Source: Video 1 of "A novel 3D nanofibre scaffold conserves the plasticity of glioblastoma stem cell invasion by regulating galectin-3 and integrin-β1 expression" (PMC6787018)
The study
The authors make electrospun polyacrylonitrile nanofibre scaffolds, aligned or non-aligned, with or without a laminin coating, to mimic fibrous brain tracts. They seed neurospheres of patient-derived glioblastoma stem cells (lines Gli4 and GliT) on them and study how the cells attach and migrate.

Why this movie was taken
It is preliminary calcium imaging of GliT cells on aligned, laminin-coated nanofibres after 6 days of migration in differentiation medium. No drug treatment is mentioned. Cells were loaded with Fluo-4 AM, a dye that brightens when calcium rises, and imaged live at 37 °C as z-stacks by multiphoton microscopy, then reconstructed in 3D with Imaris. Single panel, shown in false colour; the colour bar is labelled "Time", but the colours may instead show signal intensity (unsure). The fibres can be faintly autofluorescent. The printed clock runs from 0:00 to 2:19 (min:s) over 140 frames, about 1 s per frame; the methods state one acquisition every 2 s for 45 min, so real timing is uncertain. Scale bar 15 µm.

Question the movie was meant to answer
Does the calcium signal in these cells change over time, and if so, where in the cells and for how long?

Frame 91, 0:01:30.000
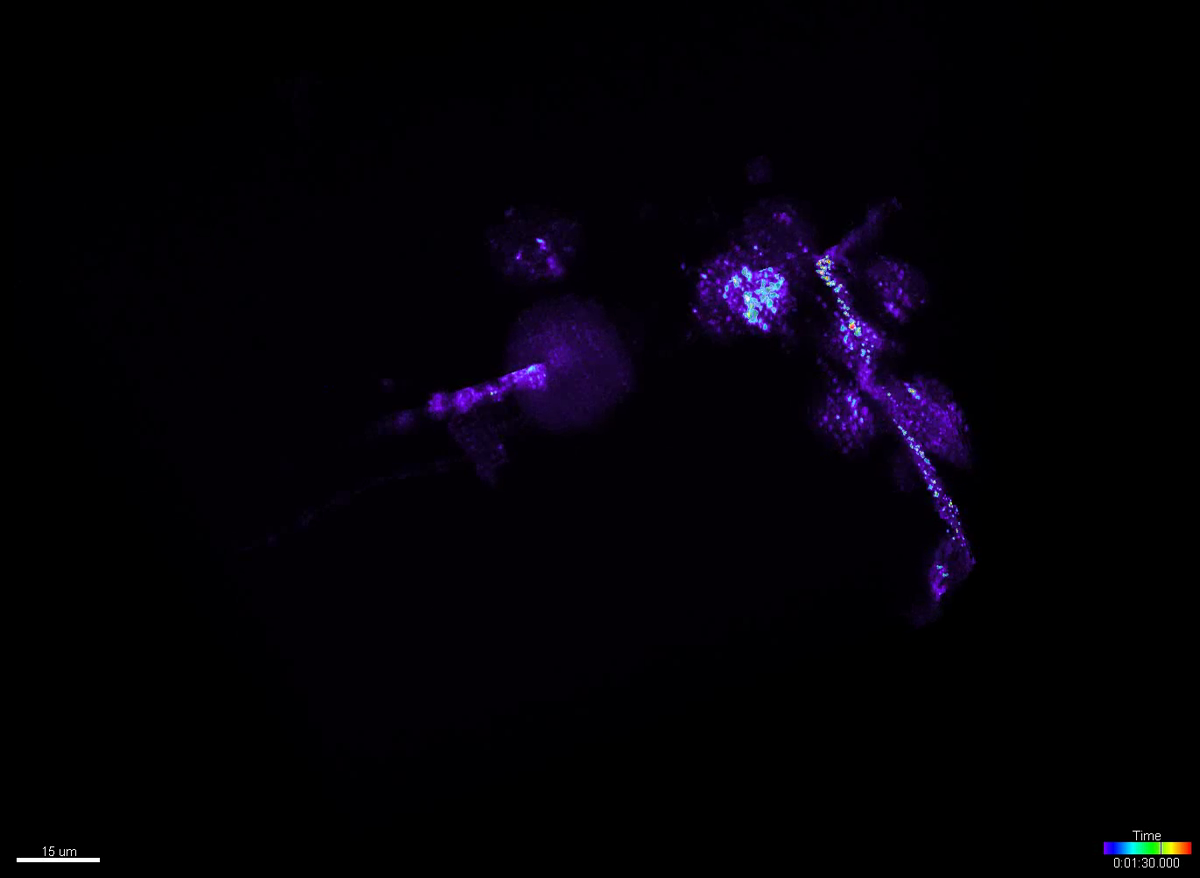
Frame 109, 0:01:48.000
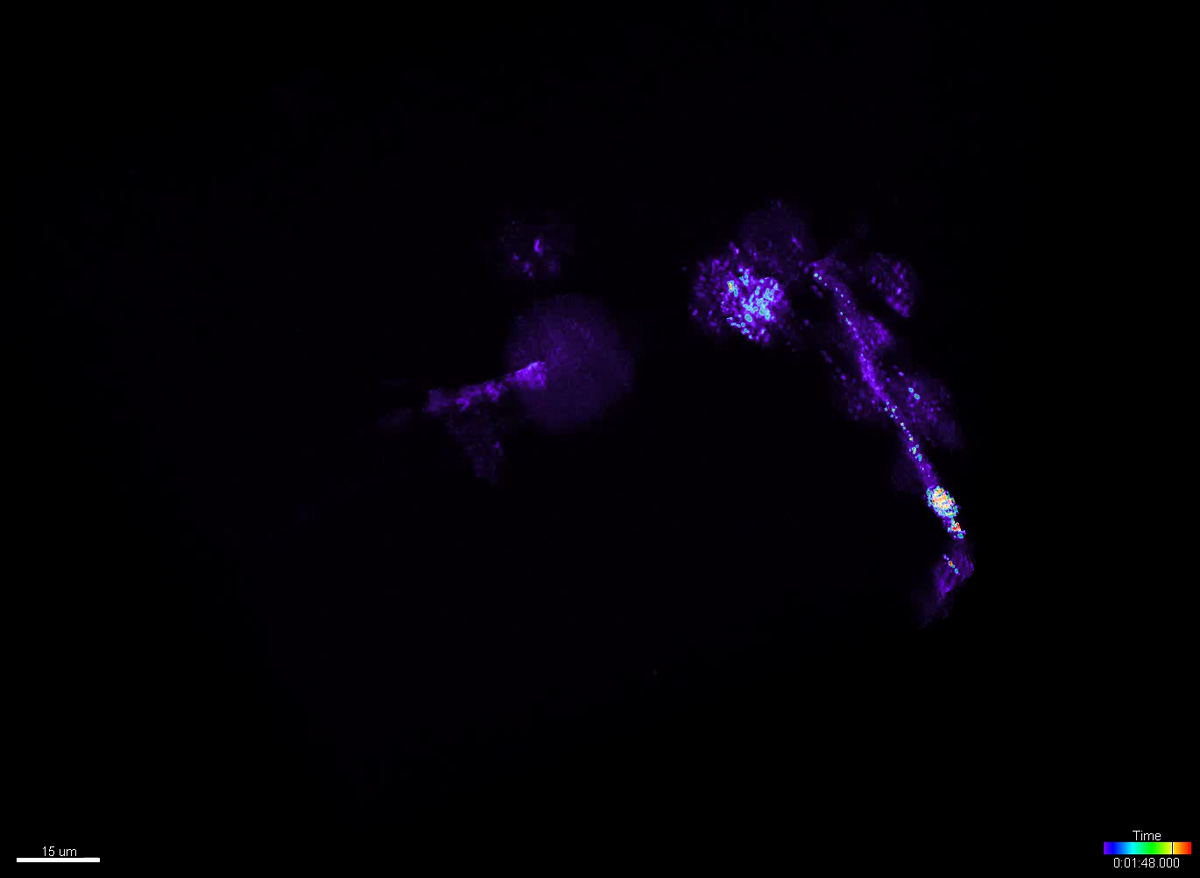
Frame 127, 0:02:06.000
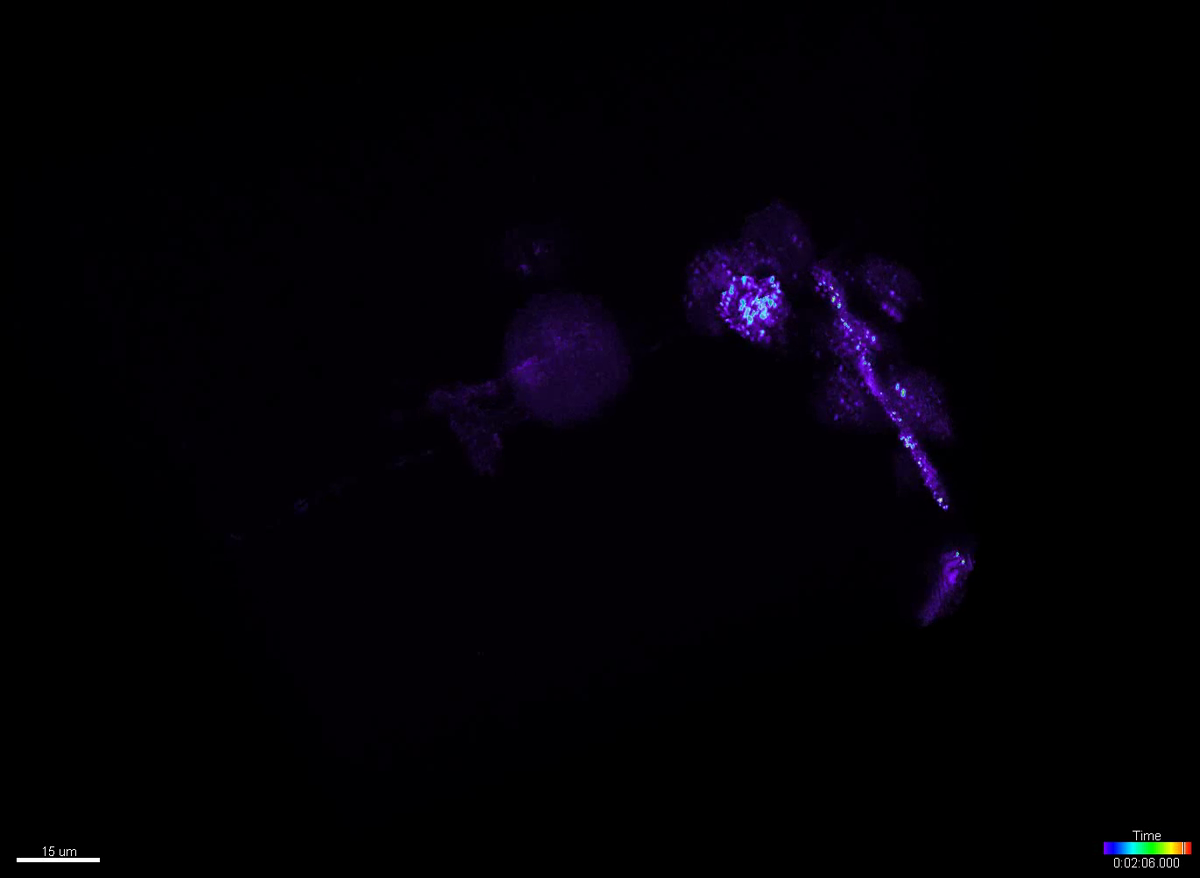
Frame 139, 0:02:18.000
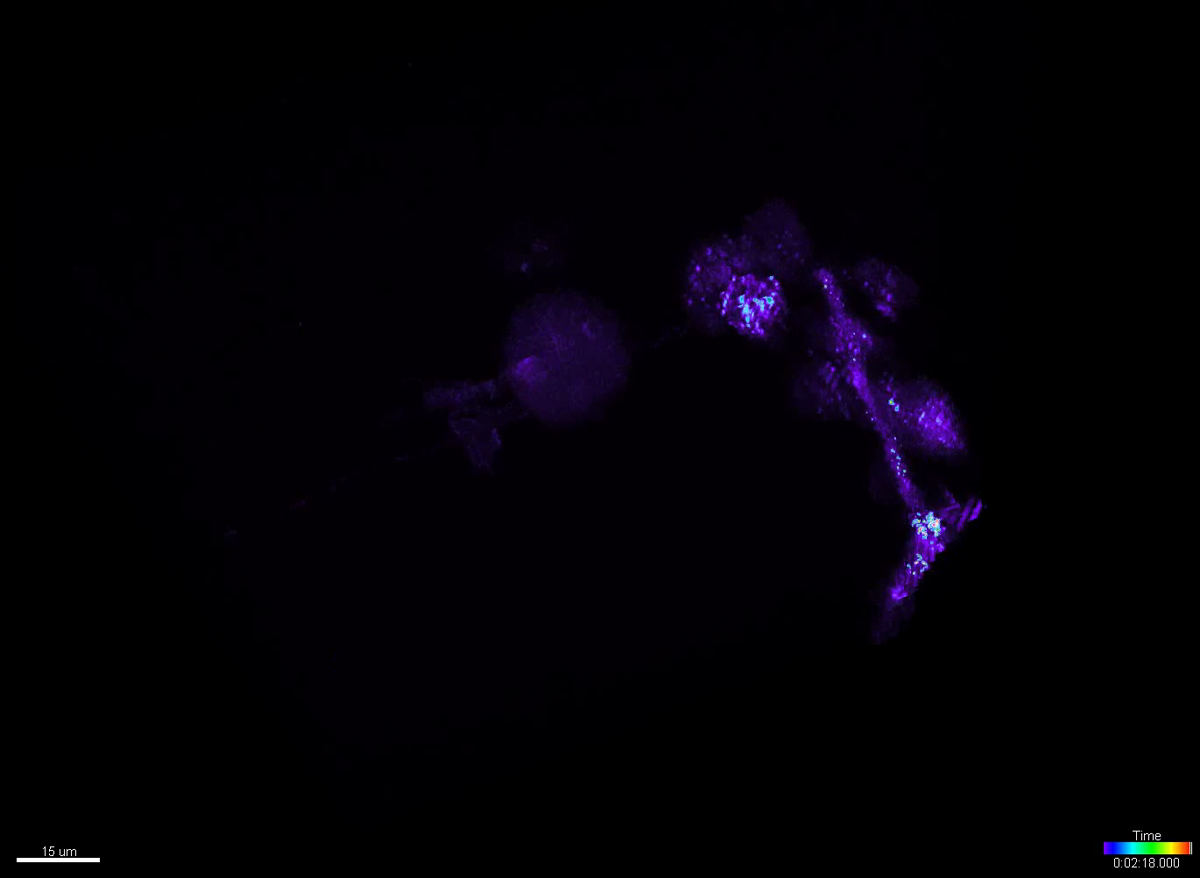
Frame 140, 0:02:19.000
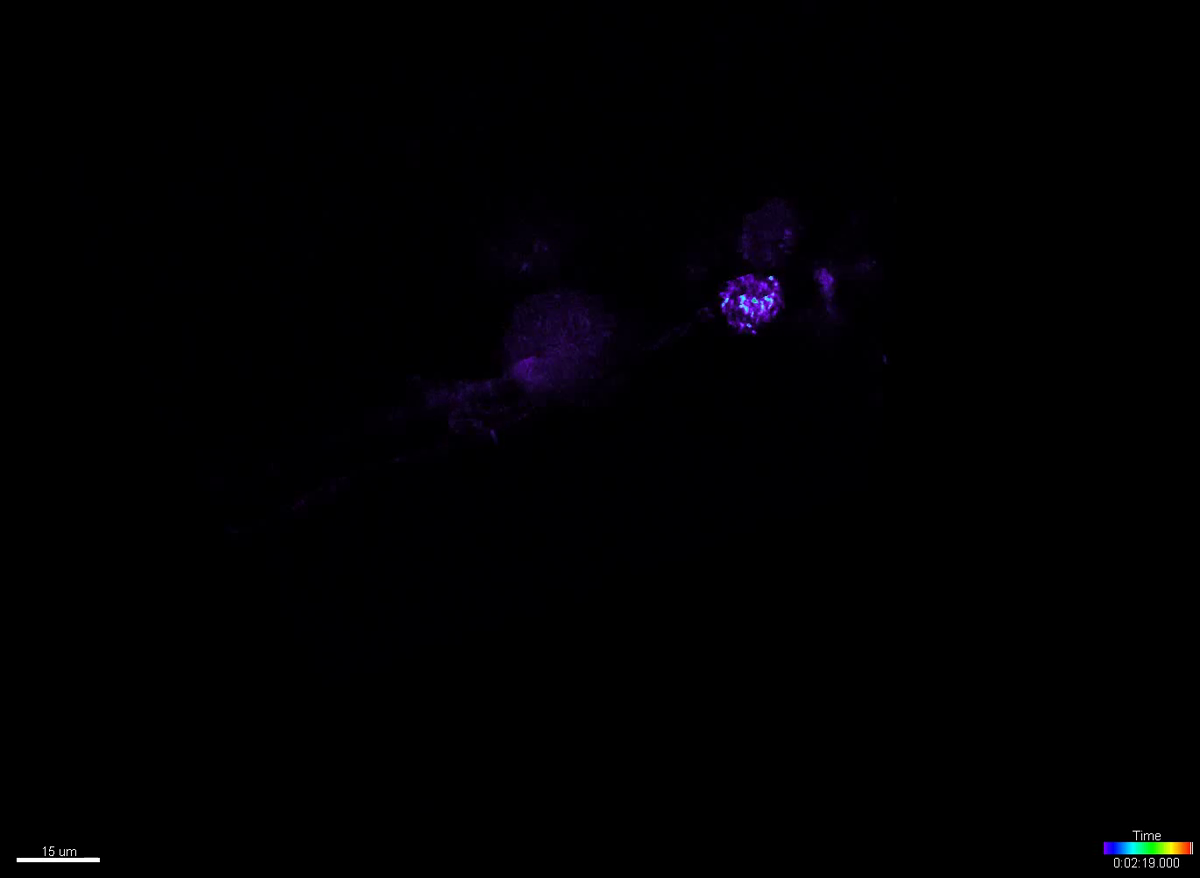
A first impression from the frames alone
Strong bursts at one strand site may be quasi-periodic, with onsets about 25 frames apart. Seen: intense Fluo-4 clusters start at the lower bend near 78, 103 and 129 s by the clock, giving intervals of roughly 25 and 26 frames, with a weaker flare near 91-93 s about halfway between the first two. The notes report recurrence but not the similar spacing. Inference: a local oscillator could set the interval, such as ER refilling and IP3-receptor recovery, or slow cyclic pulling on the process. Two intervals are far too few to prove a rhythm. The true period could be tens of seconds or about 8 min if the 45 min recording spans these 140 frames.

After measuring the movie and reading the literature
Repeated bright flares on one tumour-cell process
In one movie, one spot on a thin process of cultured brain-tumour cells flared three times, and in the one clean flare it brightened first and then thickened, but three flares are too few to show a rhythm or its cause.

The tests that would decide the cause cannot be run: there is no reference dye, raw stack, second movie or drug treatment. What follows is three flares at one site on one process.

The flares are real features of the picture. The clean one rises from frame 104, peaks at 109 and ends by 118; bright pixels go from 2-24 to 526 and back to 5. An earlier broad flare fills frames 80-88, with a weak rebound at 93, and a third starts in one frame, 129 to 130. The left soma does not jump with the third and no frames repeat. The strand above stays flat in flare 2 and largely in flare 3; in flare 1 a cell body spoils the comparison. Against full independence, summed node and mid-strand signals correlate at 0.62, and node and right soma at -0.57.

The rhythm is undecided. The first onset is not clean: the site is active from about frame 45-60 and onset times move with threshold. Yet fixed-box autocorrelation peaks at lags 24-26 in six of six versions, near the reader's spacing. It does not beat correlated noise (p=0.07-0.24), and the test misses a synthetic 25-frame rhythm once noise grows. My earlier negative test used a faulty trace. The reader's caution that two intervals are too few is right; an ER clock is neither shown nor excluded.

In flare 2 the process also changes shape. The node brightens by frame 104 while still about 1.4 um wide, then widens to 3.8 um at 109 and narrows again. Brightening before widening argues against geometry alone. This is one event: flare 1 widens weakly, flare 3 coincides with a new branch-like structure, and the node is just as wide at 93-95 when dimmer. A flare at the strand top brightens without widening. Whether calcium drives the thickening is untested, and rendered colours are not linear Fluo-4.

The printed clock is doubtful. At about 19 s per frame, from 45 min over 140 frames, intervals would be about 8 min; the speed of a moving body fits that better than 1 s (inference).

The authors already present this movie as local calcium transients in GliT filopodia, without timing or thickness. Figures 2-6 and the supplement text contain no calcium data. Spontaneous oscillations of varying frequency in migrating astrocytoma cells are the nearest opened result, and periodic glioblastoma cells are known. Recurrent calcium activity is thus ordinary; only the brightening-then-thickening sequence, clean in 1 of 3 flares, is left as a weak lead.

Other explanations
1) Local calcium oscillator (ER refilling/IP3R recovery), about 15%. For: fixed-box autocorrelation peaks at lag 24-26 in all six versions, peaks 27 and 27 frames apart, brightness precedes widening in flare 2. Against: p=0.07-0.24, onsets move with threshold, flares differ in length and shape, flare 3 comes with reshaping. My test cannot exclude it: it missed a synthetic rhythm at realistic noise. 
2) Geometry alone (bunching, tilt, passing dye-filled organelles), about 15%. For: fixed-box sum and bright area nearly the same (r=0.99), node doubles in width, striped motion artefacts, flare 3 reshaping. Against: brightness rises before width in flare 2. 
3) Slow cyclic pulling, about 3%. For: strand-top bright pixels fall from 107 to 14 as the node fills, frames 103-109. Against: overall r=-0.45, p=0.06, only -0.33 before 129. 
4) Global artefact, about 2%. Against: left soma does not jump with the site and no frames repeat. For: right-soma sum is anticorrelated with the node (r=-0.57, p=0.00; -0.40 before 129), so a small local depth shift is possible.

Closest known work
Nearest opened: PMC4032497 (opened in part). Same: spontaneous calcium transients in migrating human-type glial tumour cells, varying frequencies, 36% of cells in serum over 15 min. Differs: traces described per cell, not one site on a process; no thickness found in the passages read. 
PMC6787018 (source, opened): same movie, local transients in filopodia; no timing or thickness. 
PMC11457690 (opened in part): patient-derived glioblastoma cells with periodic or non-periodic calcium activity and transients moving through tumour microtubes; single-cell traces with periodicity criteria. It cites periodic pacemaker-like cells; Hausmann 2023 itself (Nature) was seen only in the reference list of PMC10847113 (opened in part). 
PMC6213908 (opened in part): review, oscillations of several tens of seconds in migrating glioblastoma; matches 25 s only if the printed clock is right. 
PMC5146291 (opened in part): higher calcium in stable cancer-cell filopodia; no repeated-site timing. 
PMC4061854 (abstract opening only): slow calcium waves in neuronal growth cones. 
Left as new: only brightening before local thickening, clean in 1 of 3 flares; the one search aimed at it found no match, which is not proof of absence.

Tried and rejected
Autocorrelation on a tracked blob: withdrawn as main test because the tracker jumped to the cell body or terminal segment; replaced by six fixed-box versions. Sum-area correlation 0.89 from the same tracker: replaced by 0.99 in a fixed box, which shows the two measures are hardly independent. Width on a fixed row missed flare 3; replaced by tracked-row width. Earlier claim that the rhythm is unsupported: weakened to cannot tell, because the positive control failed at higher noise. Earlier claim that the node-mid-strand correlation was only slow decline: withdrawn, since the traces were detrended. Node/strand-top seesaw: too weak (p=0.06). Other strand sites: irregular peaks, e.g. intervals 10, 37, 8, 27, 21, 6 at strand top. Splices and repeated frames: not found.

